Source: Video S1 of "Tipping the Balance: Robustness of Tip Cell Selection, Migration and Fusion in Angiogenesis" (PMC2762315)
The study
The authors build a computer model of endothelial cells in growing blood vessels and compare it with images of real vessels. New sprouts are headed by tip cells, which extend filopodia (long, thin, actin-based protrusions); stalk cells follow behind them. The model includes cell signalling, filopodia, adhesions and tension in the cell cortex.

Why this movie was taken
It is live imaging from the developing intersomitic (intersegmental) vessels in the trunk of a zebrafish embryo, used to check how the model represents tip cell behaviour. No treatment is mentioned. It is a single greyscale panel; the endothelial tip cells are bright, but the transgene or label is not given in the available text. Each frame is a 2D projection of 55 optical sections from a spinning disk confocal, 60×. There are 107 frames, with no printed clock or scale bar. Related still figures use 2 min between images; this probably applies here but is not stated for the movie.

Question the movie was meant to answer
How do the filopodia and cell bodies of neighbouring tip cells behave over time, and is there any relation between the two?

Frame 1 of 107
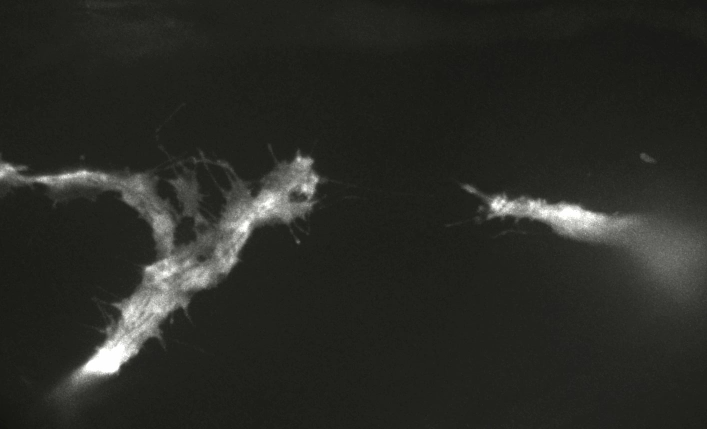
Endothelial sprouts are building the trunk vasculature here. In zebrafish, intersegmental sprouts climb from the dorsal aorta between somites. Each is led by a tip cell whose actin-rich filopodia explore the tissue and carry receptors for VEGF, while Dll4-Notch signalling biases followers toward stalk behaviour. Near the dorsal side, tip cells usually branch head-to-tail and fuse with neighbours to form the dorsal longitudinal anastomotic vessel. The movie asks whether neighbouring tip cells' filopodia and cell bodies move independently or in relation to one another, for example through contact, adhesion and cortical tension.

The sprouts appear to be at this late, branching stage, with dorsal probably upward. One sprout has forked. A long, smooth arm reaches toward a bright endothelial process at the edge of the field and may already touch it, though the projection cannot prove a junction. The other arm ends in a broad, ruffled front with short filopodia, facing a narrower tip from the next sprout. Their cell bodies remain well separated, but very faint filopodia enter the gap; contact is not established. Within the fork, a thin sheet and crossing filopodia link or overlap the arms, suggesting that protrusive activity continues there. Spikes along the trunk show that protrusion is not confined to the leading ends.

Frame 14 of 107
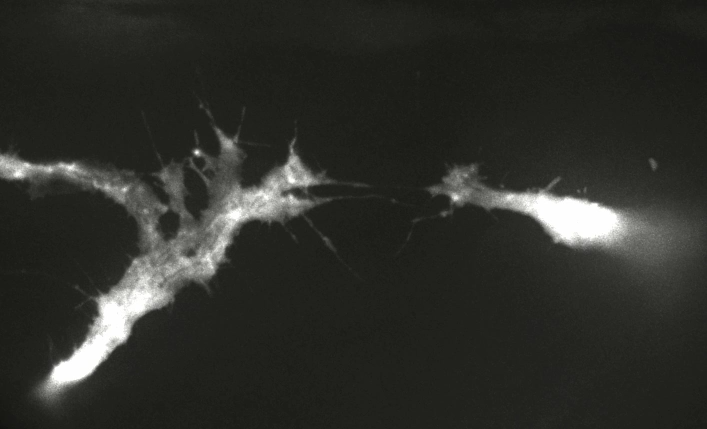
The two facing tip cells are now reaching for each other, with filopodia crossing the gap before the cell bodies do. The forked sprout's front resolves from a broad ruffle into tapered points, and two long filopodia run from them across the gap. By about frames 8–11 these converge on the base of a long filopodium that the neighbour has sent the other way, meeting or overlapping it, while the neighbour's leading end advances and spreads into a small fan. The crossing then weakens: by frame 14 the forked sprout's lower filopodium fades before it reaches the neighbour, and a faint thread runs from the upper point to the fan. The projection cannot prove adhesion, and such brief meetings may be probing. Actin polymerisation probably extends these probes, and anchored ones could help draw the cortex forward; shared guidance cues could produce the same convergence without contact.

Behind the neighbour's fan, a narrow neck leads to a swelling, bright mass, perhaps its cell body moving forward, although a focal shift could add brightness.

Exploration is not exclusively toward the neighbour: within the fork, fine crossing processes give way to thicker protrusions, one sending filopodia dorsally, while others angle ventrally from the front.

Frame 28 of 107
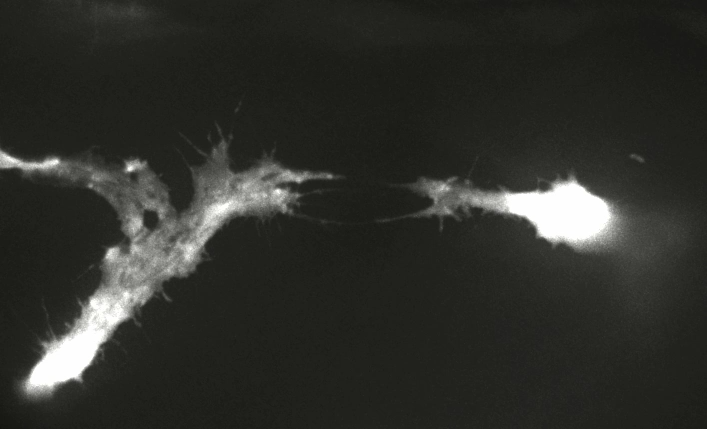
The two tip cells now make filopodial contact along two routes while their bodies stay apart. On the dorsal route, the neighbour pushes a thin, faint lamella forward onto the forked sprout's two crossing filopodia around frames 16–20, then draws it back by frames 22–25, leaving at most a fine thread. On the ventral side, the long filopodia that angled away from the forked sprout's front withdraw, and a strand from each cell lines up by frame 20 into a shallow arc that stays nearly continuous, with brief faint spells, to the end. The dorsal meeting was therefore broad but short-lived, the ventral one fine but steadier. That persistence favours contact and adhesion over chance overlap, though no junction is resolved. Probably unanchored filopodia retract while adhered ones are stabilised.

Any pull has not yet closed the gap. The neighbour's fan repeatedly narrows and rebranches, and its bright mass becomes broader and rounder, but the apparent advance of the mass is no larger than the drift of the forked sprout in the same direction, so it adds little support for cell-body migration.

Within the fork, the middle protrusion merges with or overlaps the long arm, leaving one small gap, while the adjoining gap opens into a notch: the sheet is being remodelled away from the leading ends too.

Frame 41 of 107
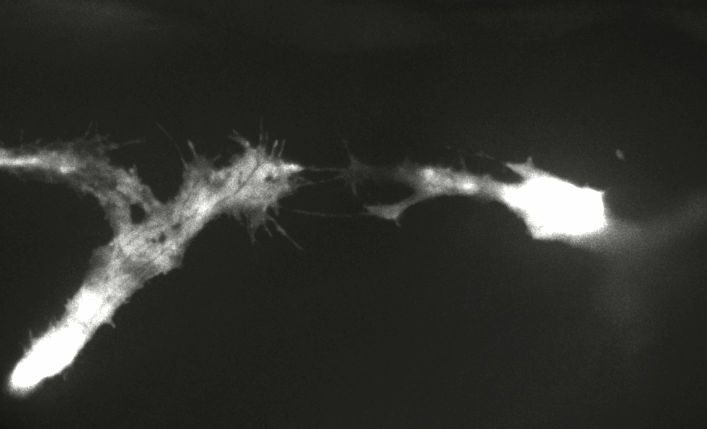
The neighbouring tip cell is now converting its filopodial link into thicker processes. Its fan splits into two arms, and the ventral one thickens along roughly the same path as the earlier persistent strand, ending in a small foot met by a filopodium from the forked sprout. Later, a fainter dorsal arm reaches a spiky tip where filopodia from both cells meet or overlap. This sequence fits adhered filopodia guiding cytoplasm and actin forward, though shared cues could do the same and fusion is not shown.

The narrowing is one-sided. Allowing for field drift, the neighbour's arms advance while its bright mass barely does. The mass turns angular as the neck brightens, perhaps from cortical tension. The forked sprout's tapered points shorten into a compact front with many filopodia, and its dorsal side protrusion largely retracts. Long ventral filopodia reappear there, so exploration has not become exclusive to the link.

The fork's gap narrows late, while small dark spots appear nearby, perhaps local thinning or vacuoles.

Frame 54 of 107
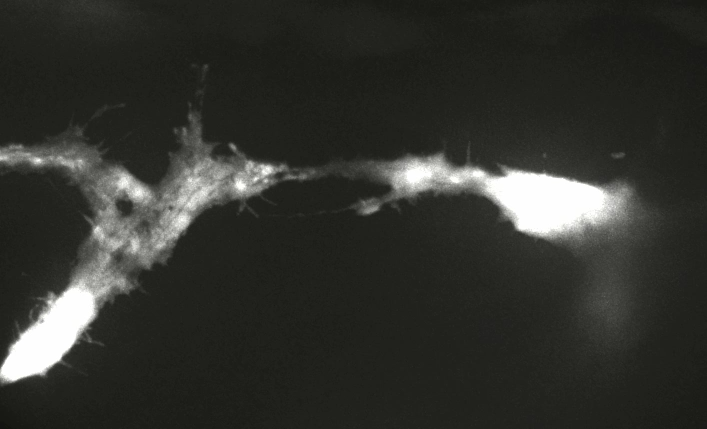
The two tip cells are consolidating their link along the dorsal route. The forked sprout's broad front loses most of its radiating filopodia and tapers to a point, while the neighbour's dorsal arm advances to meet it, replacing the filopodia-only gap with a thin, nearly continuous bridge. The axial alignment suggests adhesion under tension. In zebrafish, contact between filopodia of neighbouring tip cells is followed by a junctional spot that becomes a ring around the future lumen [PMC8380458], but this projection cannot show a junction, a lumen or fusion.

The ventral arm goes the other way: it thins and shortens to a stub, then partly regrows, with a fine strand still running ahead of it toward the forked sprout. Both routes carried filopodial contact earlier, and the ventral one was the steadier, so persistence of a fine link did not decide which route would thicken.

Contact does not end exploration. The forked sprout's dorsal protrusion regrows tall and spiky, and the trunk base sprouts more filopodia. The neighbour's bright mass elongates and smooths, but its leading-edge shift resembles that of the fork, so migration remains unproven. The fork's main gap widens, then partly closes, while smaller ones fluctuate, consistent with continuing remodelling.

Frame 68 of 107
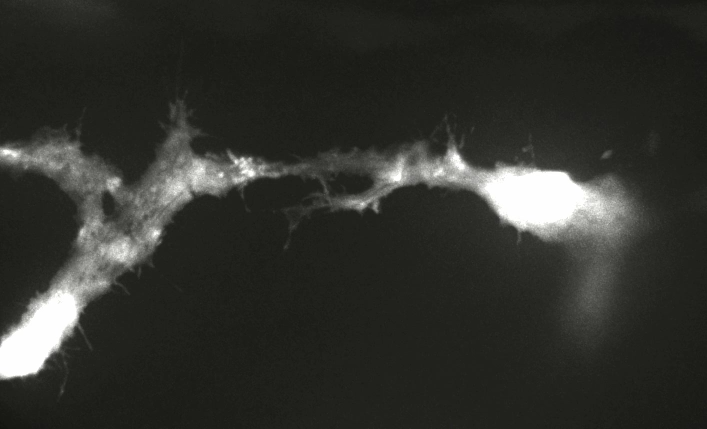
The neighbouring tip cell is strengthening the dorsal bridge while rebuilding its ventral arm, so the two routes now coexist. The bridge first becomes faint and beaded beside the forked sprout's front, then thickens into a ruffled strip, suggesting that the early contact was still labile. As the arms fill out, the bright swelling where they diverge becomes less compact, perhaps because cytoplasm and membrane spread forward. Bright spots persist at the forked sprout's end of the bridge; they could be ruffles, vesicles or a forming junction.

The ventral arm branches, shortens, then grows back longer, with fine processes that meet or overlap the dorsal arm and partly enclose a gap. My earlier reading of consolidation along the dorsal route alone was premature.

The bodies do not converge beyond the shared drift, so protrusions, not cell-body migration, are making the connection. Exploration continues: filopodia reappear dorsally along the neighbour's neck, and the forked sprout's dorsal spike shortens and re-extends. Its fork gap narrows to a slit.

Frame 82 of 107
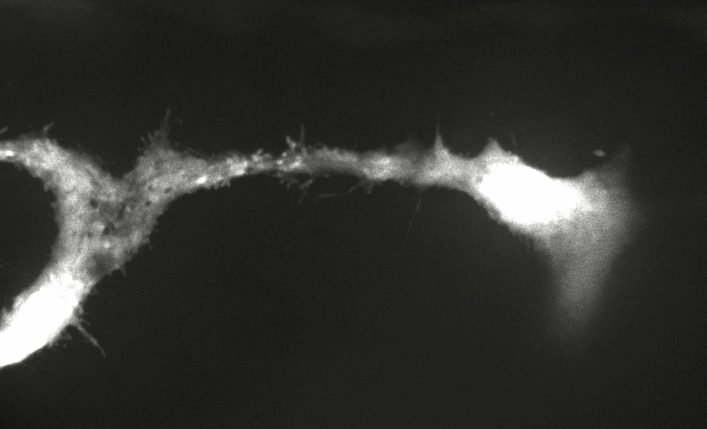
The two tip cells are consolidating onto one bridge. The neighbour's ventral arm loses its branches, shortens to a stub close to the dorsal arm, and by the end is withdrawn or merged into it, leaving only fine ventral filopodia. The two routes I described as coexisting were therefore temporary.

Meanwhile the thin stretch of the bridge fills in, and the forked sprout's front draws out into a smooth taper. This fits membrane and cytoplasm being pulled or pushed along a stable adhesion, probably under cortical tension. A late cluster of short filopodia and bright spots midway may mark the cell-cell contact zone, though fusion and a lumen are unproven. Cell-body convergence is still not clear.

The fork's slit breaks into several gaps that become dim patches and pits, leaving a more continuous sheet. The forked sprout's dorsal spike shortens, but the trunk base keeps extending and retracting long filopodia, so exploration declines locally rather than everywhere. Behind the neighbour's bright mass, its dimmer process sharpens and brightens, perhaps partly from focus.

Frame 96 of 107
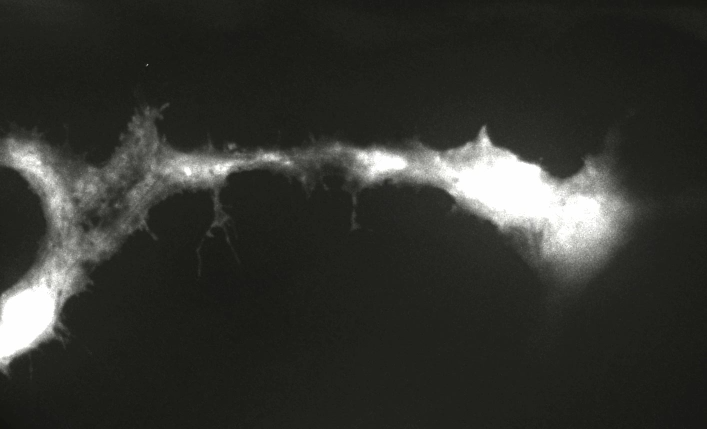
The connected tip cells are keeping their bridge while exploration resumes ventrally. The bridge stays continuous throughout, fitting a stable adhesion under tension, but its middle remains thin and uneven and a bright swelling gathers in the neighbour's half, perhaps cytoplasm and membrane moving along it. The midway cluster of spikes and spots soon disperses, so it was a poor marker of the contact zone.

From both halves, filopodia then reach ventrally: long single probes come first, one on the neighbour's side gaining a thickened node, followed near the fork by a branched one with a node of its own. Connection therefore does not switch protrusion off.

The forked sprout's dorsal spike regrows into a broad, ruffled protrusion. Below it, the sheet dims and its pits lengthen into slits beside brighter arms, so it had not settled into the continuous sheet I suggested.

The neighbour's bright mass lengthens by roughly a quarter. Its front moves toward the bridge and keeps pace with the drifting fork, while its rear end stays behind, so it stretches or spreads without closing the distance. Brightness also spreads into the rear process as the ventral tail, probably the sprout's stalk, fades. That could be cytoplasm or another cell moving up, or a change of focus.

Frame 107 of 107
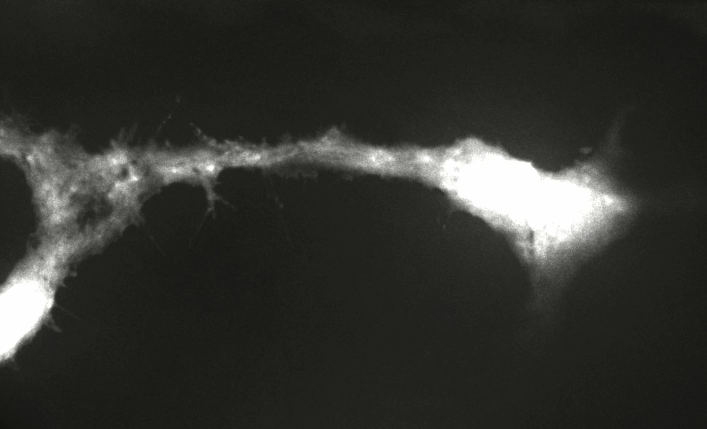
The two connected tip cells are evening out their bridge while most of the ventral exploration winds down. The uneven middle fills in as the bright swelling in the neighbour's half spreads out, fitting cytoplasm and membrane redistributing along a held adhesion, though fusion and a lumen remain unproven.

The branched ventral process near the fork first sends out one very long filopodium, which withdraws to leave a short branched stub. The neighbour's ventral probe is lost sooner, perhaps because neither found a lasting anchor. Fine new filopodia still appear dorsally and ventrally.

The forked sprout's broad dorsal protrusion narrows as a slit opens beside it, then sinks into the sheet as the slit closes, leaving small pits.

The neighbour's bright mass keeps growing longer and now takes in most of its rear process. The ventral tail narrows to a thin taper and stays much dimmer than before it faded. Together these fit cell material gathering from the stalk into the dorsal vessel, but a focal change could contribute and the mass is too bright for its level to be read. The distance between fork and mass still does not shrink: across the movie, filopodial contact precedes bridge-building, and the one late change in a cell body is lengthening rather than convergence.

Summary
Neighbouring endothelial sprouts explored with filopodia, then built a continuous bridge, which probably belongs to the forming dorsal longitudinal vessel. Times assume 2 min per frame, which is not stated for this movie. At frame 1 (0 min), a wide gap separated the forked sprout's front from its neighbour. Filopodia from both cells first met or overlapped around frames 8–11 (about 14–20 min). Between frames 16 and 20 (30–38 min) the neighbour laid a thin lamella on the dorsal filopodia and withdrew it, and a ventral filopodial arc formed and largely persisted. The neighbour's arms thickened by frame 41 (80 min), and a thin dorsal bridge spanned the gap by frame 54 (106 min). It was briefly faint and beaded, then filled by about frame 67 (132 min). The ventral arm regrew around frame 68 (134 min), then was withdrawn or merged by frame 82 (162 min). The bridge was smoother by frame 107 (212 min), while fresh filopodia kept appearing.

This order fits adhered filopodia guiding actin, membrane and cytoplasm into one path, probably under cortical tension. In zebrafish, lamellipodia often spread from stable tip-cell filopodia, yet sprouts still migrate, more slowly, when filopodia are suppressed [PMC11841990], so filopodia may help rather than be essential. Shared guidance cues could contribute. Junctions, fusion and a lumen were not resolved.

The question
The movie answers this partly. Filopodia extend and retract repeatedly, and they span the gap before thicker cell processes do (frames 8–54). The leading parts of the cells change shape in step with this. The neighbour's fan narrows, branches and advances, and the forked sprout's front tapers and loses many filopodia as the bridge forms (frames 41–54). That supports a link between filopodial contact and local remodelling, but it does not show cause.

The main cell masses do not converge. The forked sprout drifts further than the neighbour, so the distance between the fork and the centre of the neighbour's mass grows by roughly 13% (frames 13–107). The front of that mass keeps pace with the fork (frames 28–107) while its rear stays put, so the mass lengthens by about half, mostly after the bridge is made (frames 85–107). This could be the cell body spreading or being stretched toward the bridge, or partly a change of focus. Cell boundaries and nuclei are not visible, and this is one pair without a perturbation.

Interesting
1. Two routes carried early filopodial contact. The dorsal one was broad but brief and the ventral one finer but steadier (frames 16–28), yet the dorsal route became the bridge (frames 41–82). Adhesion strength, tension or a dorsal cue may select among contacts. I am confident of the sequence but not of the mechanism. Image VE-cadherin with F-actin, cut one arm by laser, and see whether the other takes over.

2. The sheet within the fork repeatedly opened and filled gaps, and its pits reopened after apparent smoothing (frames 1, 54, 82, 107). It could be remodelling the branch point, or the pits could be vacuoles or thin regions. Remodelling is fairly certain; the nature of the pits is not. Membrane and junction markers with high-resolution 3D imaging would distinguish these.

3. Bright masses grew in the rear parts of both sprouts before the bridge was continuous (frames 1–54), and the neighbour's grew again, by about 70% in area, as its ventral tail dimmed (frames 82–107). Cells or cytoplasm may have moved up from the stalk behind the tips, but focus, thickness or reporter level could explain it, and the masses are too bright for their level to be read. My confidence is low. Track nuclei and a separate cytoplasmic label through the full stacks.

